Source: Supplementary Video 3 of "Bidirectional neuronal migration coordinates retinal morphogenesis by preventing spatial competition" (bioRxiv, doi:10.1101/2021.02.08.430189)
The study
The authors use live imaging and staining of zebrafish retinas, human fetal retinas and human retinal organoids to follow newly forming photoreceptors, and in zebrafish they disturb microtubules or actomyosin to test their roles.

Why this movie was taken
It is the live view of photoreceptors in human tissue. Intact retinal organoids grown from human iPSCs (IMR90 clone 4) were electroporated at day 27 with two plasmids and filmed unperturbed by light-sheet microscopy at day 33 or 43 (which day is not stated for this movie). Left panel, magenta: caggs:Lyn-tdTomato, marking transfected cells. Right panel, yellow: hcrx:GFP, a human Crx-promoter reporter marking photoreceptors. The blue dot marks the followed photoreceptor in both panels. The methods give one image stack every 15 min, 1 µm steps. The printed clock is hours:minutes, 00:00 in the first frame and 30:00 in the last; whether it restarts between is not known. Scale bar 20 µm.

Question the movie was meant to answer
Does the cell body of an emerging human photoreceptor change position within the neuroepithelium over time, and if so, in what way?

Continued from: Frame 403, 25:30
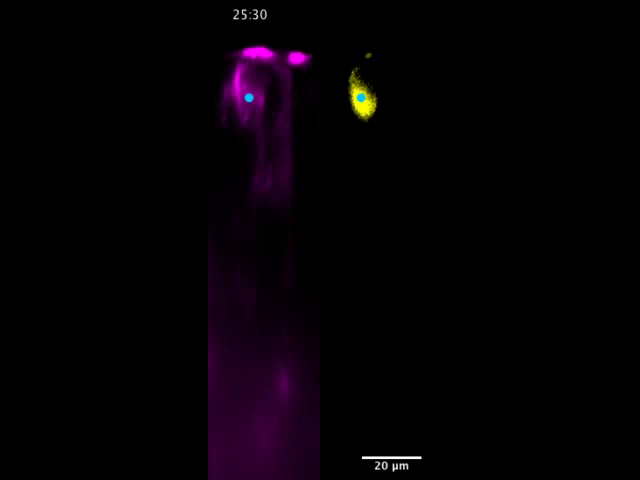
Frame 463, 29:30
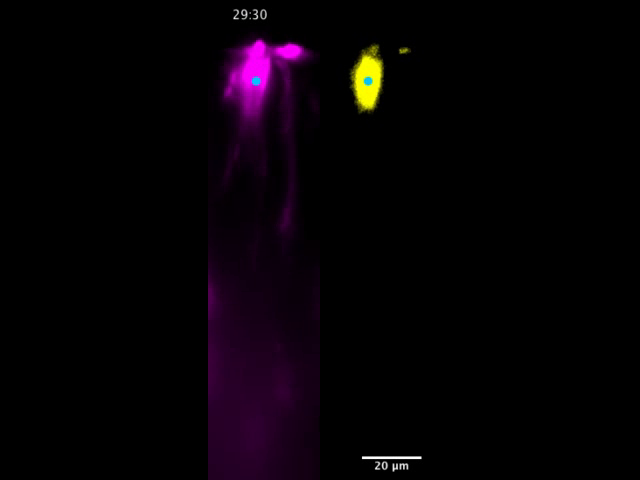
The photoreceptor's cell body completes its return, ending shallower than it began. It stays about 15 µm below the level apical surface until 27:30, rises to about 10–12 µm by 28:00–28:15 and then holds at 9–11 µm. The pause at 25:30 was therefore not its final position.

The soma reshapes repeatedly on the way, so this is not a single shape change. By 25:45 the Crx-positive body has stretched into a narrow column about 21 µm long, which it keeps until about 27:00 while the mark stays at roughly the same depth. At 27:15–27:30 it is compact again, 10–11 µm wide below a thin neck reaching the surface. By 28:00 GFP fills that neck as a broader column about 22 µm long, while its basal edge has not risen; the edge lifts only 2–3 µm by 28:45. The final step thus includes the soma probably spreading into its own apical process, which strengthens the case for retained tethering. Actomyosin squeezing from below could do this, but is untested.

Lyn-tdTomato brightens around the soma but not in deep tissue, favouring better focus or membrane gathering over uniform scaling; strong GFP may still exaggerate the soma's widening. Thin basal strands persist, with ownership unresolved. The Crx-unlabelled neighbour's long process remains, so this shortening is not shared by all cells.

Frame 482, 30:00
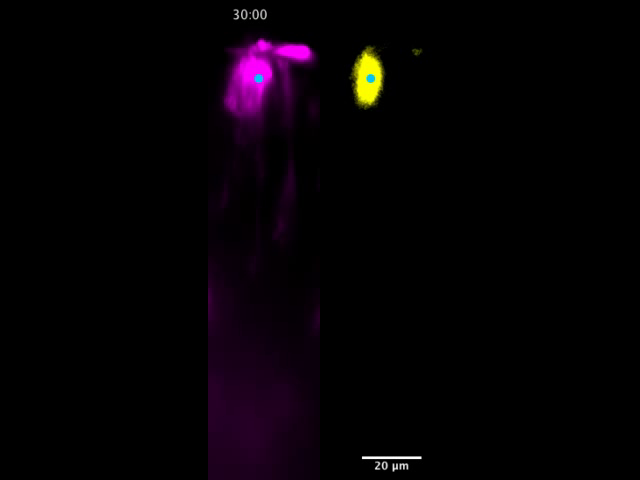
The photoreceptor's cell body keeps its apical position, 9–10 µm below the surface, where it has sat since 28:00. The Crx-positive soma narrows slightly at 29:45, then becomes a smooth oval about 21 µm long and 10 µm wide as its faint apical taper merges into the body. This is small, but fits a soma settling into its former apical process.

Lyn-tdTomato now spreads about 16 µm wide, beyond the GFP on one side, so a Crx-unlabelled neighbour probably overlaps; part of the brightening I credited to membrane gathering may be that cell. The small surface GFP-channel spot still shifts with the brightest tdTomato, so bleed-through remains likely there.

Over 30 hours, this human photoreceptor's soma therefore moves bidirectionally: from 15–20 µm deep to about 70 µm by 10:00, then back apically in bursts, with pauses and reversals. Continuity across the 16:30 jump is inferred, the motors are untested, and a later excursion cannot be excluded.

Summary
The human retinal neuroepithelium contains elongated cells whose somata can shift along the apicobasal axis. The followed photoreceptor starts 15–20 µm below the apical surface and lingers there with minor steps. It then sinks in bursts after 03:45, reaching about 45 µm by 06:15 and roughly 70 µm at 10:00. It rebounds to about 54 µm by 10:45, wavers between 53 and 63 µm, and climbs to 36 µm by 14:45, including about 10 µm in one 15-minute step. After pauses and a small relapse, it reaches 21–22 µm by 20:45, drops briefly at 23:15, and stays 9–11 µm deep from about 28:15 to 30:00. The main basal run averages 7–8 µm per hour; the return averages about 3 µm per hour and is less direct, with more pauses and reversals.

Crx-driven GFP is faint but above background around the apical soma until 04:45, is lost while the soma lies deep, reappears weakly by 12:15 and fills the soma by 14:45, reporting photoreceptor fate. Lyn-tdTomato shows stalks and thin basal strands consistent with movement inside an elongated, apically tethered cell, though overlapping membranes leave their ownership uncertain. In zebrafish, stabilized microtubules support basal translocation of retinal ganglion cells [PMC5767219], and actomyosin the apical return of photoreceptors; in mouse, dynein drives apical photoreceptor movement and basal drift is probably passive [PMC8356022]. This unperturbed movie cannot identify the motors.

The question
Yes: the emerging photoreceptor's soma moves bidirectionally, first basally and then back to the apical side, with the slower, more halting leg being the return. The movie answers this clearly for the marked cell, but only partly as a rule for human photoreceptors, because it follows one cell. Pause-and-move translocation of CRX-positive cells has also been filmed in other human organoids [PMC10696917].

The key frames are 00:00 (apical start), 09:30–10:00 (deep excursion), 13:45–14:45 and 18:45–20:45 (return), and 30:00 (apical settling). The surface stays nearly level and neighbours follow different paths, so bulk tissue flow cannot explain it. A dim labelled soma underlies the mark through the basal phase, but GFP does not confirm its identity at depth, and identity across the 16:30 jump is inferred.

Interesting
First, Crx-driven GFP thickens around 13:00–13:45, while the soma still waits at 53–57 µm, just before its sustained climb. Rising Crx activity might help switch direction: in human organoids with one CRX copy, only about 20% of CRX-positive cells moved apically, against about 60% in controls [PMC10696917]. However, weak signal around the soma before the basal run suggests the promoter was already active, unless that was bleed-through, and depth, display scaling and GFP maturation blur the onset. The accumulation itself is fairly secure, because GFP was undetectable near 37 µm on the way down and filled the soma there on the way back. Tracking many cells with a faster-reporting Crx transcription reporter, with and without CRX, would test the link.

Second, the soma reverses abruptly at its deepest point, rising about 15 µm between 10:00 and 10:30 before stalling. Recoil of a stretched apical process, a motor switch or neighbours' pushing could do this. The reversal is fairly secure, its cause unknown. Laser cutting the process, with microtubule and myosin reporters, would separate these.

Third, near the surface the soma alternates between a long column (25:45–27:00), a compact body with a thin neck (27:15–27:30) and a column again at 28:00, when GFP fills the neck before the basal edge rises. The soma may finish its return by repeatedly reshaping into its apical process, perhaps squeezed from below. Confidence is moderate, because brightness and focus change. Sparse nuclear and membrane labels with local myosin inhibition would test it.

